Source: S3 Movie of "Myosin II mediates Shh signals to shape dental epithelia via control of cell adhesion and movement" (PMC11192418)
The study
The authors ask how cells of the embryonic mouse dental epithelium behave as the incisor bud invaginates into the underlying mesenchyme, and what part non-muscle myosin II and Shh signalling play. They use conditional knockouts, drug-treated explants and live imaging of mandible slices.

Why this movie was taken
It is part of the description of normal cell behaviour in control tissue, here a close-up of the basal layer of the incisor epithelium. The tissue is a cultured sagittal mandible slice from a control K14CreER;R26mT/mG embryo at about E13.0, imaged by two-photon microscopy with z-stacks every 5 min. Green is membrane GFP in cells where CreER has recombined the reporter; red is membrane tdTomato where it has not. Magenta dots and a white arrow are annotations added by the authors: dots follow cells of interest, the arrow points to a feature they track. Single panel; the printed clock runs from 00:00 to 05:30, apparently h:min. Scale bar 10 µm.

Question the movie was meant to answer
What happens over several hours to a marked basal-layer cell, in its shape, its position and its relation to the layers around it?

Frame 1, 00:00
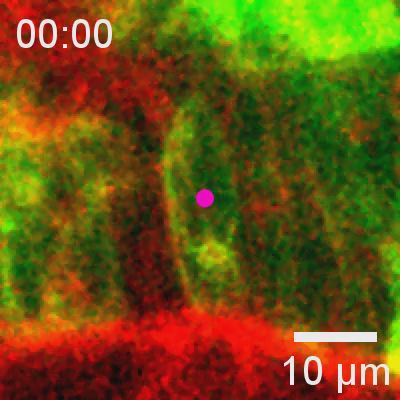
The incisor bud is an epithelium folding down into jaw mesenchyme. Its basal cells stand as a columnar layer on a basement membrane, with looser suprabasal cells stacked above. In comparable pseudostratified epithelia, nuclei travel along the cell's long axis with the cell cycle, and cells round up to divide, often away from the basement membrane. Basal cells may also detach and move up. Following one labelled cell tests which of these occurs here, and whether it keeps its basal contact.

K14CreER acts only in epithelium, so the continuous tdTomato band along the lower edge is probably mesenchyme at the basement membrane, while the strongly GFP-positive mass opposite probably belongs to suprabasal cells. Recombination is mosaic: the marked cell carries membrane GFP, and the narrow column beside it still has only tdTomato, so their shared border stands out.

At the start the marked cell is a tall column, roughly 25 µm by 8 µm, its basal end reaching the tdTomato band and its other end tapering toward the suprabasal layer. The dim interior around the dot is probably the nucleus; the compact GFP spot on its basal side may be internal membrane, perhaps Golgi or endosomes. It shows no mitotic rounding.

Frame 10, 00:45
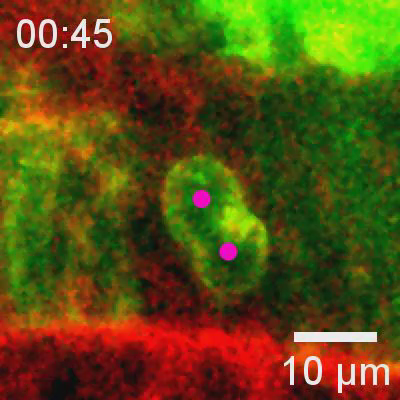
The marked cell has entered mitosis and is now dividing, so the tall column at the start was probably already close to mitotic entry. Over about 20 minutes it shortens from roughly 25 to 15 µm and widens to 11–12 µm, mostly by drawing in its suprabasal end. In other epithelia, cortical actomyosin and osmotic swelling drive such rounding. It rounds in the lower half of the layer rather than moving away from the basement membrane; a thin basal process could persist unseen.

Between 00:40 and 00:45 it lengthens obliquely and narrows at its middle, as in anaphase and cytokinesis. The two future daughters lie mainly one above the other, their axis tilted some 25–30° from the cell's original long axis, so only the lower is close to the basement membrane. Whether the upper one leaves the layer is still open.

The GFP-rich patch ends beside the furrow. It is probably internal membrane, though an intact Golgi is less likely because the Golgi usually disperses in mitosis.

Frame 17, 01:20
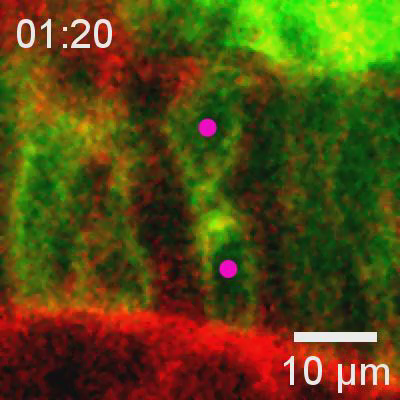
Cytokinesis has separated the daughters, which are re-elongating along the layer's height into unequal positions. Their centres move from about 7 to 17 µm apart, mostly by 01:10. The upper daughter does most of this, rising about 9 µm toward the suprabasal cells while the lower one settles about 2 µm. Their axis swings from nearly 30° to under 10° of the basal cell axis, so the oblique division becomes almost vertical. Neighbours squeezing the daughters back into a narrow column could drive this, as could active extension of their ends.

The lower daughter reaches the tdTomato band by about 00:55 and narrows into a 6 µm column. The upper daughter tapers at both ends and has no visible basal contact, though a thin process could be hidden.

A GFP-rich bar between them at 01:00–01:10 probably marks their new shared membranes near the midbody. The separate patch above the lower nucleus fits Golgi or endosomes regathering. Whether the upper daughter reinserts is open.

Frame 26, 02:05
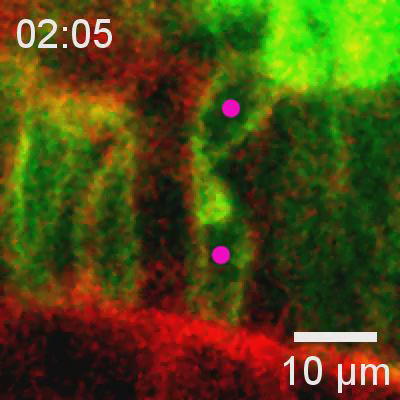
The daughters have stopped moving apart and are now taking different shapes, the lower as a basal column, the upper as a wedge against the suprabasal cells. Their centres stay about 17–18 µm apart. The upper daughter rises only another 2 µm or so, mostly by 01:30. From about 01:40 its basal-facing side becomes steeply slanted, while its broad end spreads under the strongly GFP-positive suprabasal cells. A neighbour fills the notch between the sisters and may help squeeze the upper one.

The lower daughter remains at the basement membrane, about 7 µm wide. A thin GFP-positive strand links the sisters. It looks more like the lower daughter's suprabasal end growing past its sister's tip, but a basal process from the upper daughter would look similar. If it is one, the upper daughter could still reinsert; otherwise, it has no visible basal contact.

The GFP-rich patch persists above the lower nucleus and enlarges to about 4 µm, supporting regathered Golgi or endosomes over a transient midbody signal.

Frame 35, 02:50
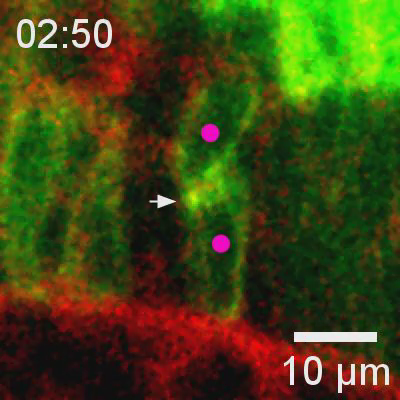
The upper daughter has reversed course and is moving back toward the basement membrane, which weakens the idea that it was joining the suprabasal layer. It rounds up by about 02:20, while its nuclear region begins a steady descent, from roughly 26 to 22 µm above the basement membrane over the interval. From about 02:30 it leaves the strongly GFP-positive suprabasal cells and lengthens into an oblique column. The sisters' centres close from about 18 to 13 µm, almost wholly through this descent, since the lower daughter keeps its basal contact and its height.

At 02:20 a clear border separates the rounded upper daughter from the strand below, so the strand seen earlier was probably the lower daughter's suprabasal end. That end broadens with its GFP-rich patch by 02:40, and the neighbour's notch largely closes. At 02:50 the upper daughter's tapered tip, probably what the arrow marks, slants down alongside its sister, still about 12–13 µm above the basement membrane. This looks like the start of reinsertion, perhaps by active protrusion, pull from an unseen basal process, or crowding from above. Basal contact is not yet visible.

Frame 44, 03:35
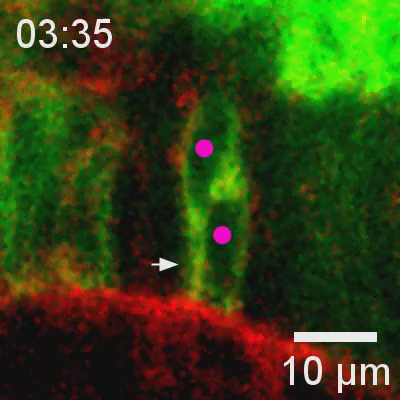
The upper daughter is reinserting into the basal layer by sending a thin process down beside its sister, and by about 03:30–03:35 this reaches the tdTomato band at the basement membrane. The tip edges down only some 2 µm until 03:15, then advances about 6 µm in 15 minutes, fastest between 03:15 and 03:20. The nuclear region sinks about 3 µm over the whole interval, continuing its earlier slow descent, so the final spurt belongs to the process rather than the cell body. That fits active protrusion better than crowding simply pushing the whole cell down, though crowding may contribute. In intestinal organoids, daughters re-extending basally after division need actin but not microtubules (PMC6023609); neither is labelled here.

The process, about 2 µm wide, wedges between the lower daughter and the tdTomato-positive neighbour, and the lower daughter narrows from roughly 7 to 4–5 µm. Closely apposed membranes probably make the process GFP-bright. A pre-existing filament thickening from above remains possible, but none was visible ahead of the tip. Contact looks likely, though integrin adhesion cannot be judged here.

The GFP-rich patch and the tip form one bright band at 03:05–03:20, but by 03:30 they are distinct and the patch stays above the lower nucleus, so it probably belongs to the lower daughter.

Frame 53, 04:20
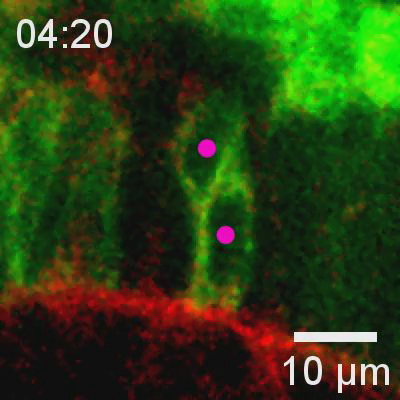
The upper daughter holds its new foothold, while the descent of its cell body has stalled. Its process still reaches the tdTomato band after 45 minutes, so reinsertion looks sustained rather than a brief probe, although adhesion itself remains unproven. By about 04:00 the cell body tapers sharply into a slender stalk, which thins slightly, from roughly 2.4 to just under 2 µm, and at times has a slightly broader foot at the basement membrane. The nuclear region levels off about 18 µm above that membrane, some 8 µm below its highest position near 02:00, and 10–11 µm from its sister's, with no sign of cytoplasm or nucleus moving into the process.

The lower daughter regains width, from about 4.5 to more than 5 µm, probably squeezing the stalk, while the upper cell body bulges toward the tdTomato-positive neighbour. The lower daughter's suprabasal end runs obliquely beside its sister, with a more diffuse GFP patch. The sisters now interlock with staggered nuclei, as in a pseudostratified layer; actomyosin- or microtubule-based forces could still lower the upper nucleus further.

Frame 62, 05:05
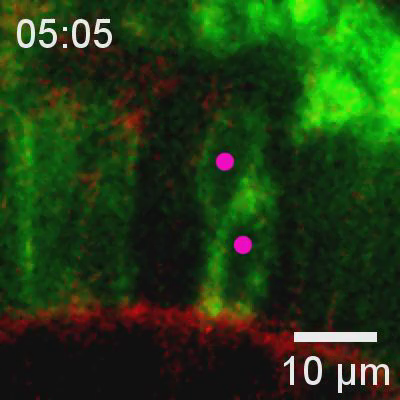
The upper daughter has kept its basal foothold for about 95 minutes, and the upper part of its process may be filling out, which strengthens the case for stable reinsertion. The abrupt V where cell body met stalk becomes a gradual taper, beginning about 10–11 µm above the basement membrane instead of 12–13 µm. The stalk widens only slightly, from just under 2 to about 2.3 µm, a small change while the membrane signal is fading. Cytoplasm may be entering the process, a first hint of the cell body following its tip.

The nucleus has not clearly joined in. It stays about 18 µm above the basement membrane and 10–11 µm from its sister's, with a brief approach near 04:30 that does not last. By 05:00 each sister has its own GFP-bright foot at the tdTomato band, consistent with two separate basal attachments, though adhesion is not labelled. The lower daughter stays about 5–5.5 µm wide, with its GFP-rich patch still wedged between the staggered nuclei, so the pair drifts with its neighbours without rearranging.

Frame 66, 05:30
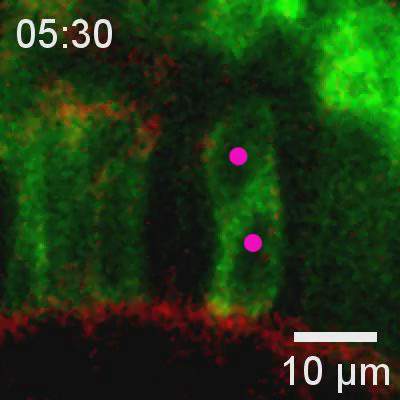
The sisters end the movie as neighbouring columns of one basal layer, and the upper daughter's reinsertion holds to the last frame. Its process still ends in a GFP-bright foot at the tdTomato band, about two hours after arrival, so a brief probe is unlikely, though adhesion remains unlabelled. The lower stalk stays about 2 µm wide, and the nuclear region remains some 18 µm above the basement membrane and 10–11 µm from its sister's. Since the foot arrived, the nucleus has therefore hardly moved: its earlier 8 µm descent ended around contact, leaving it well above its sister's in a pseudostratified arrangement. Further descent could still follow.

The lower daughter broadens slightly, from about 5 to 6 µm. Its GFP-rich patch looks compact at 05:15, then diffuse along the oblique border between sisters, perhaps because Golgi or endosomes disperse or leave the focal plane.

Over 5.5 hours, this basal cell divided, temporarily displaced one daughter upward, and apparently kept both in the layer. One lineage cannot show how common this is, or which motors drive it.

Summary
The incisor epithelium renews its columnar basal layer by division while staying anchored on mesenchyme, so displaced daughters must either join the suprabasal cells or regain basal reach. Here, a tall GFP-positive basal cell shortens and rounds in the lower half of the layer, then divides obliquely at 00:40–00:45. By 01:20 the daughters lie almost one above the other, about 17 µm apart. The lower one reaches the basement membrane zone, marked by the tdTomato band, by about 00:55. The upper one wedges against suprabasal cells with no visible basal contact. It rounds by 02:20 and turns back, its nuclear region sinking steadily from about 26 µm above the basement membrane near 02:00 to 18–19 µm by 03:35. Its tip edges down beside its sister, then from 03:15 a thin process shoots down between the sister and a tdTomato-positive neighbour, reaching the band by about 03:30–03:35. The process persists to 05:30, widening only slightly, while the upper nucleus stays near 18 µm. Active, probably actin-based, protrusion fits the late spurt, but neither the motors nor adhesion were labelled.

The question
The movie answers this clearly for one lineage's shape and position, but only partly for its attachment. The marked cell changes from column (00:00) to rounded, dividing cell (by 00:45), then to two unequally placed daughters (01:20). One keeps its basal position; the other is displaced toward the suprabasal layer, starts back (before 02:50), and regains basal reach by about 03:30–03:35. Both have feet at the tdTomato band at 04:20 and 05:30, so both apparently remain basal cells, with staggered nuclei. A hair-thin process retained through division could have escaped detection, so true detachment is unproven, as is adhesion. One lineage cannot show how common this is.

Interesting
1. The upper daughter's nuclear region descends about 8 µm before and during protrusion, then stops some 18 µm above the basement membrane for the two hours after contact. Slow descent and the fast process may be separate steps, with contact or a crowded layer ending the descent. I am fairly confident of the order, less so of the cause. In intestinal organoids, both the nucleus and the basal edge need actin, not microtubules, to return after division (PMC6023609). Nuclear and F-actin reporters, with acute actin, myosin II or microtubule inhibition, would test it here.

2. The process descends along its sister's flank. The sister contact may guide it, or this may simply be the easiest gap. In another movie of this study (S5), a displaced daughter reaches down on the side away from its sister, with other cells between them, so sister contact is probably not required. Confidence is low from two lineages. Many mosaic lineages, some with the lower sister laser-ablated or E-cadherin reduced, would distinguish these.

3. A GFP-rich patch lies basal to the mother's probable nucleus but on the suprabasal side of the lower daughter's, with no equally clear patch in the upper daughter. Internal membranes may repolarise or be inherited unequally. Confidence is low, since focal plane could hide a second patch. Golgi and centrosome reporters with full z-stacks would test it.

